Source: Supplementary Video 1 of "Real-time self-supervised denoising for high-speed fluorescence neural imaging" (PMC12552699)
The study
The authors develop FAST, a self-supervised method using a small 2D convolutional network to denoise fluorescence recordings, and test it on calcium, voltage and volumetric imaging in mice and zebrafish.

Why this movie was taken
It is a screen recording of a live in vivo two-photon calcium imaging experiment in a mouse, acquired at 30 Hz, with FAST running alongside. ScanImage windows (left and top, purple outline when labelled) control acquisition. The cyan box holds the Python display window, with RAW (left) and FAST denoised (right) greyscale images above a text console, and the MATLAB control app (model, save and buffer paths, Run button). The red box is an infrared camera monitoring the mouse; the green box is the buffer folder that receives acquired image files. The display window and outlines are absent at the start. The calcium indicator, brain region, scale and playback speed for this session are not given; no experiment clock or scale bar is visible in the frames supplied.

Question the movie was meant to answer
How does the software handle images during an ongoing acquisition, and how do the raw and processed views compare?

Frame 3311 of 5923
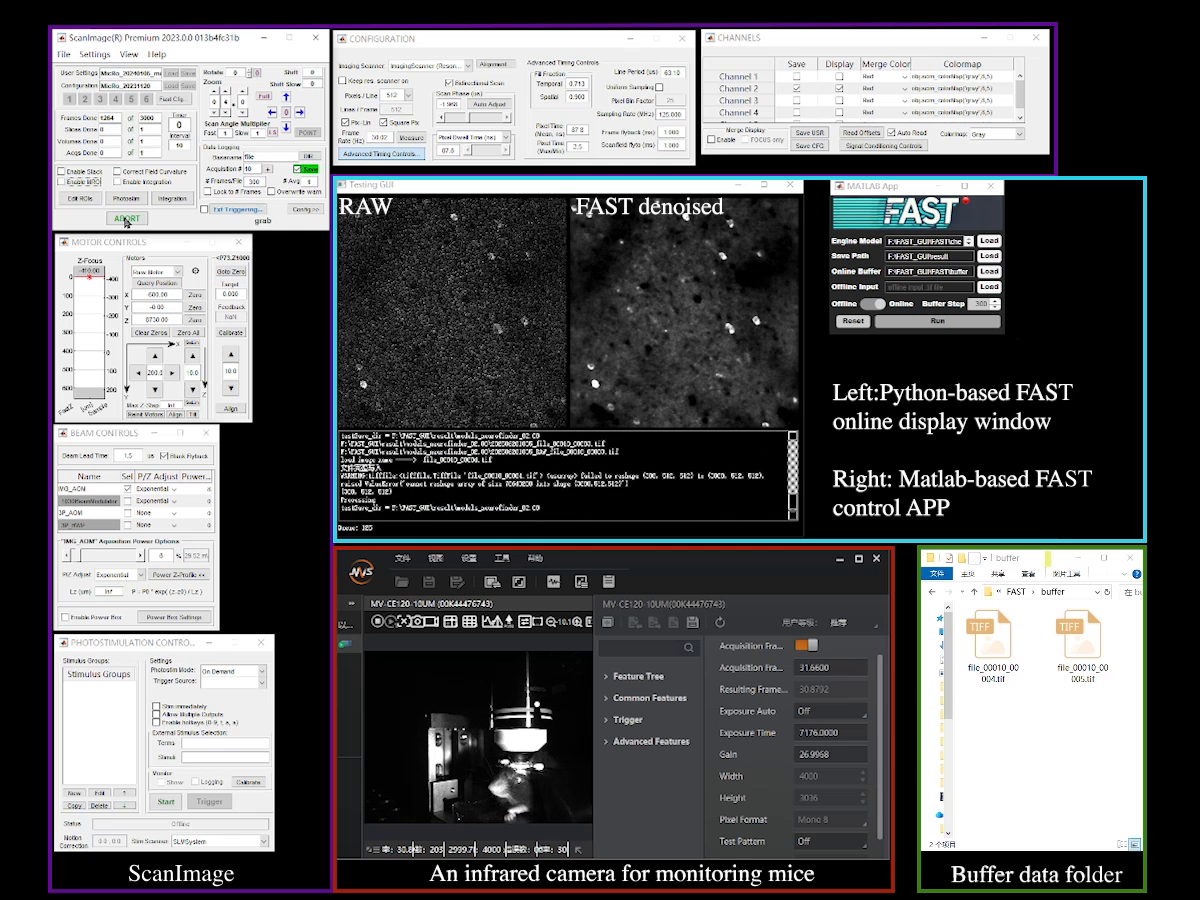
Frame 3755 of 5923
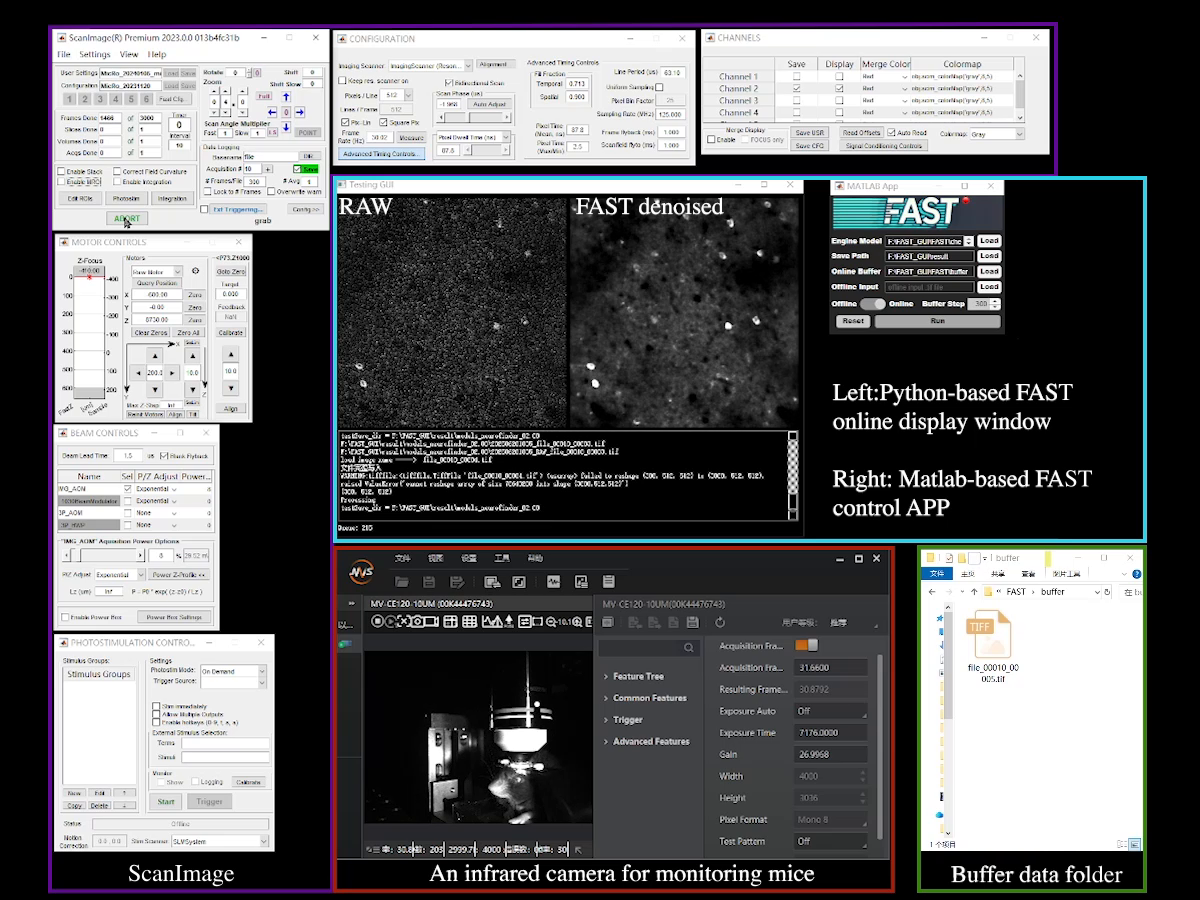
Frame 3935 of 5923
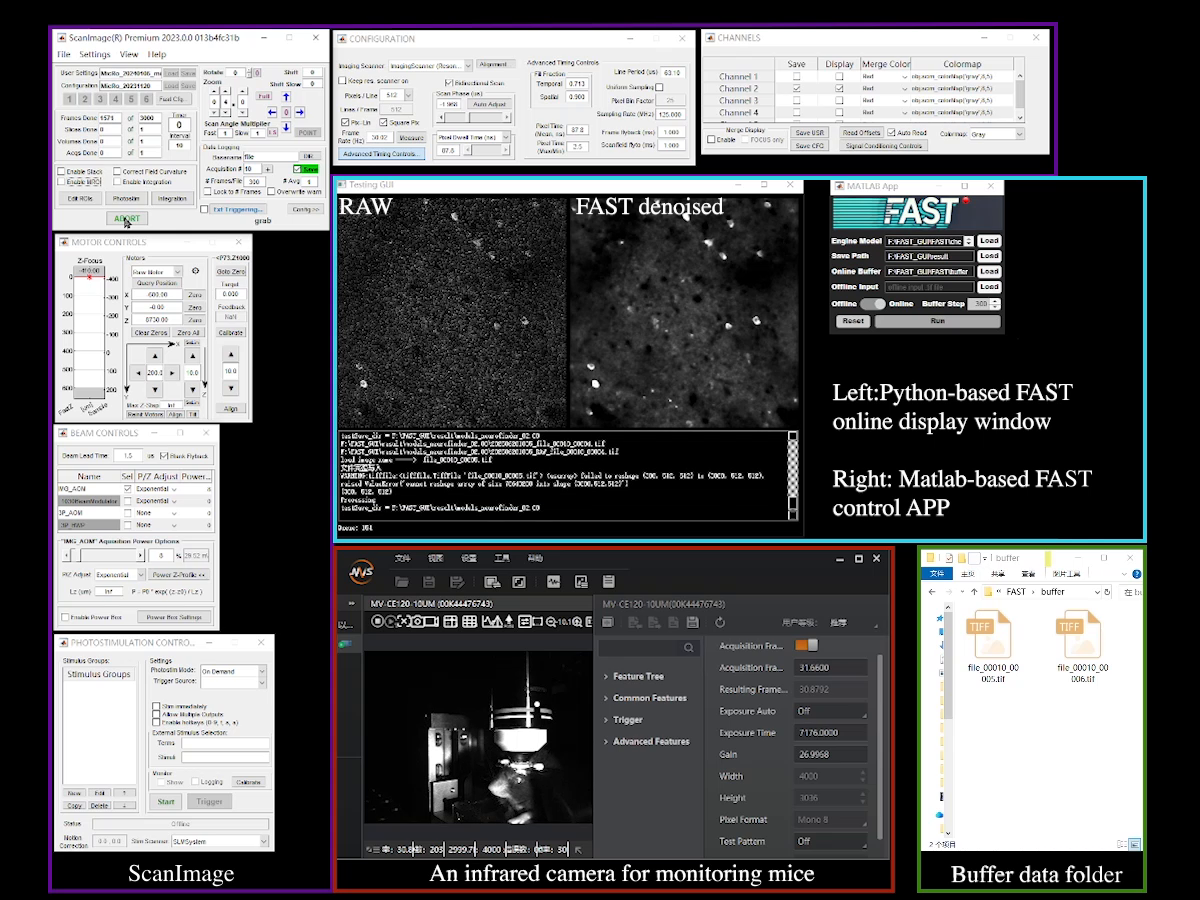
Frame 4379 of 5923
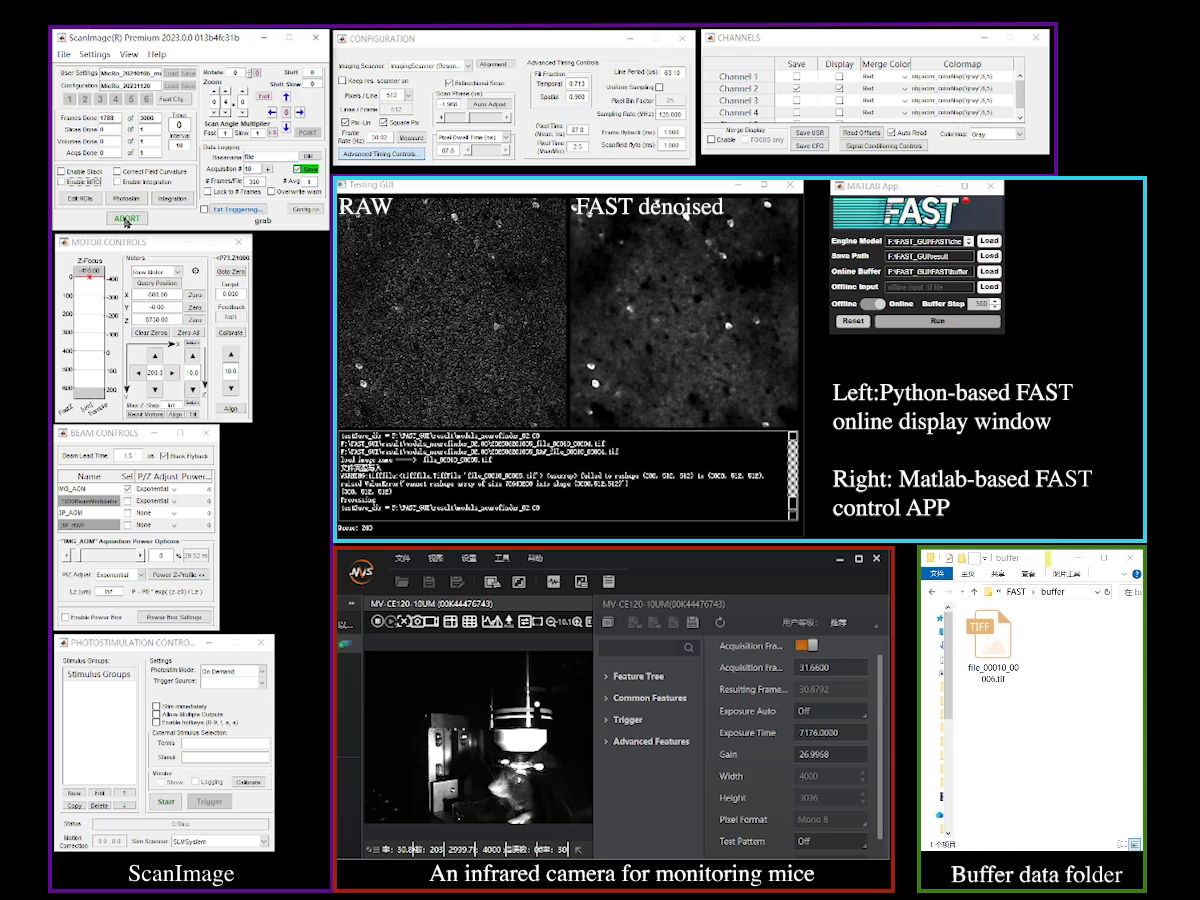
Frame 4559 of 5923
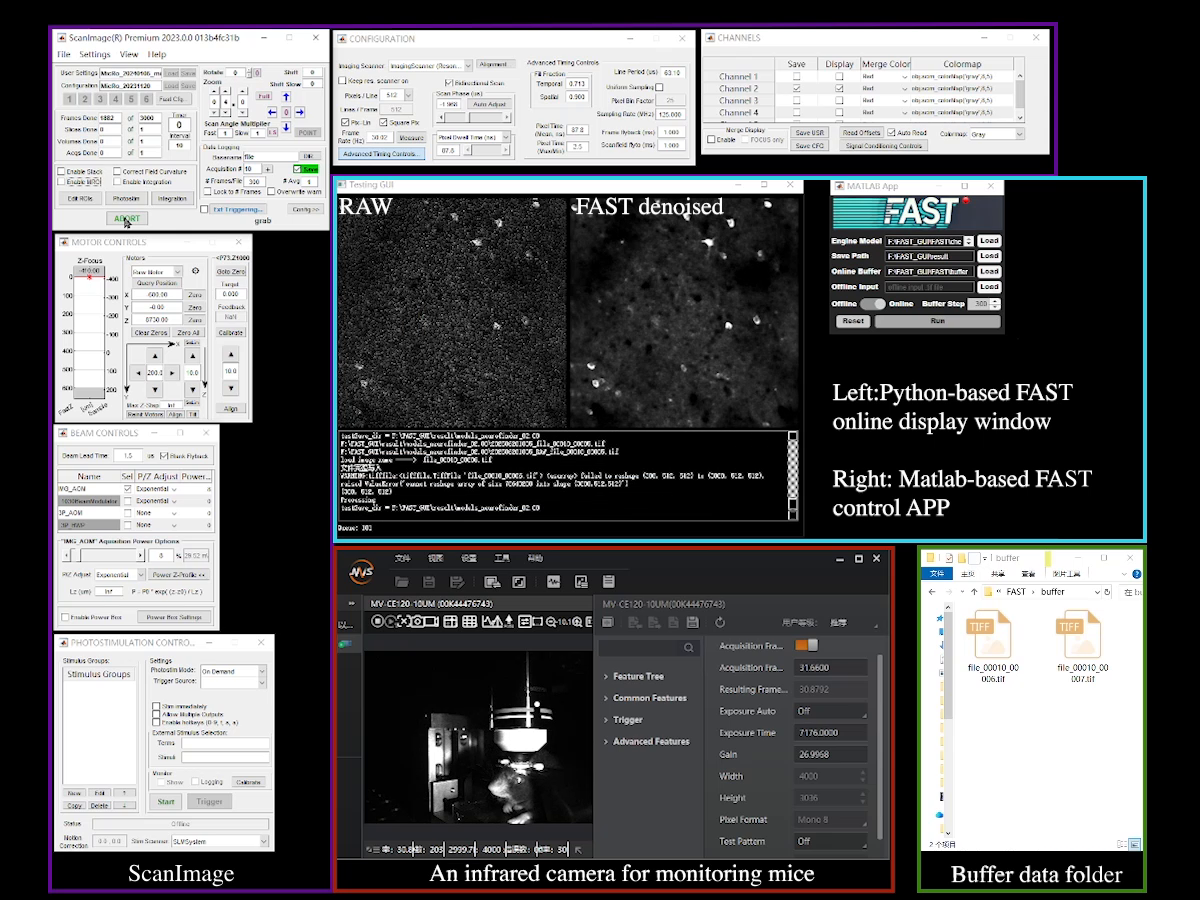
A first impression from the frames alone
With the display lag removed, the field shift and widespread soma fading fall on or just after the longest forepaw bout. The summary reported no firm match between movement and activity, but the block joins give a usable mapping. From notes: joins at 2281, 2981, 3681, 4391 and 5101, about 240 displayed images per roughly 700 movie frames, and about 2.03 movie frames per ScanImage frame. The sideways shift displayed at about 4700-5000 lies in block 5. It was acquired at about ScanImage frames 1305-1405, or movie frames 3390-3600, if the undisplayed part is the end of each block. If the undisplayed part is the start, these values move about 120 movie frames later. The forepaw bout ran through frames 3311-3541, so the shift overlaps it or starts at its end. In the same displayed stretch both lower-pair cells, the right-edge cell, its inner neighbour and several top somata fade, while averaged neuropil RAW rises 7-8% and the irregular top neuron stays bright. Seen: the shift, the fading and the bout. Inference: their alignment and any causal link. Movement or arousal may have suppressed these somata while driving neuropil, or the brain may have moved axially as well as sideways.

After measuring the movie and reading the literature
Many cortical neurons dim during one paw bout
Once the software's display delay is removed, 14 of 24 tracked bright neurons in a mouse's cortex fade together during and just after its longest paw-movement bout while dark landmarks in the tissue stay recognisable, which favours a real fall in activity over lost focus, but this was seen in one bout only and three shorter bouts did not show it.

One long paw bout, one mass fade: that is the size of this result. Three shorter bouts in displayed data showed no such fade, and the tests that would settle cause (more bouts, a z-stack, saved timestamps) cannot be run here.

The movie shows the mouse live but its brain late. The window prints its queue length, which grows by four lots of about 60 images per 300-frame file and drains steadily, so 240 are displayed, in the first-in, first-out design of Fig. 1. Save-message timing suggests the last 60 frames are never shown, and isolated paw movements match field jerks under that reading only.

On that clock the long bout spans acquired frames 1258-1372. The field slides by 1-2 display pixels at 1300-1320 and part of the offset persists. In RAW contrast against local surround, 14 of 24 cells lose more than 0.3 of their range within 110 frames (14 of 30 with every detected spot); nowhere else do more than 7 (8 of 30). Shuffled traces give p=0.002 for synchrony, which says nothing about cause.

The neuropil half of the claim fails: RAW brightens as much inside a vessel shadow, and FAST output always reaches 255, so its background brightens as bright cells dim.

Loss of focus is unlikely to be the main cause. Of 17 measurable falls, 12 start before the slide, and the population mean was rising before the bout and falls through it with no step at the slide. Some cells rise or later recover. The dark-hole pattern agrees before and after at 0.967, against 0.95 for an earlier pair of windows. Points against me: that is below the 0.998 split-half ceiling, the test tolerates blur, a cruder structure measure gave a low match, and displacement mildly lowers contrast in three of six blocks. A small axial contribution stays open, especially for cells that never return.

Cause is inference. Spontaneous turnover is strong, two of 17 falls begin before the bout, and chance overlap is roughly one in ten. Arousal, region and cell type are untested.

The source text, figures and supplements examined use the movie to show the software and do not report this. The nearest opened paper, PMC9512619, finds 21% of visual-cortex cells depressed after fidgets; barrel cortex mostly rises with running (PMC6565743). What remains new is a larger falling share in one event among bright cells, which selection could inflate.

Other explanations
1. Axial movement takes cells out of focus (about 15% as main cause; a small contribution is likely enough to be left open). For: sideways movement is real, dx stays offset, cells 0, 5, 6, 9, 12 have not recovered by the end, and displacement mildly lowers contrast in 3 of 6 blocks. Against: 12 of 17 cells start before the shift, no step at the shift, hole changes no larger than in an earlier pair, other cells recover or rise. Somata change relatively little for displacements of a few microns (PMC7318612).
2. Ordinary spontaneous turnover that happened to coincide with the bout (about 25%). For: cells switch on and off for tens of seconds throughout; three short bouts do nothing; chance overlap is roughly 1 in 10 (inference). Against: 14 of 24 against at most 7 elsewhere. The p=0.002 tests that the fade is synchronous, not that the bout caused it.
3. Display scaling (under 5% for the fade; accepted for the FAST brightening and RAW neuropil rise). Ratio and difference measures agree, but both come from screen pixels.
4. Bleaching (under 2%): some cells recover or newly brighten.
5. Wrong clock (about 10%): with the lost 60 frames at the start, 13 of 17 drops are still inside the bout and 4 come after, but the jerk/paw matches are lost.

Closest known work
Nearest: PMC9512619 (passages opened), spontaneous fidgets in mouse visual cortex: 21.3% of neurons depressed, 12% active, 13.9% phasic, with prolonged responses and motion checks. Same: sustained falls in some cells and rises in others around a spontaneous movement. What is left as new: only a larger falling share (14-16 of 24), in cells picked for brightness, at one long paw bout, region unstated; selection of bright cells could itself raise that share.
PMC6565743 (passages opened): barrel cortex, running and whisking raise most L2/3 cells and lower some; opposite majority sign.
PMC7318612 (passages opened): movement-linked axial shifts of several microns; matches rival 1.
PMC10089924 (passages opened): arousal, noradrenaline and visual-cortex state; possible mechanism only.
PMC12293227, PMC11136495 (not opened; abstracts only): locomotion in somatosensory cortex; behaviour-aligned cortical imaging.

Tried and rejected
Neuropil drive during the fade: rejected, equal RAW rise in a vessel shadow. FAST field brightening as biology: rejected, maximum fixed at 255. Starting 60 frames lost: disfavoured, not excluded. General paw-to-displacement coupling: not significant without the long bout. Lag scans gave scattered best offsets (-120 to +160) and cannot set the clock. Band-passed structure correlation (0.92 pre to post, among the lowest values in that matrix) went against a stable plane, but bright-cell halos and short windows contaminate it; I replaced it with the dark-hole test. In the first hole test the 56-frame pre-bout window correlated only 0.90-0.93 with every other window, earlier and later alike, so it is noise-limited; pooling 1020-1140 (and 1000-1020) with 1200-1256 gave 0.967.

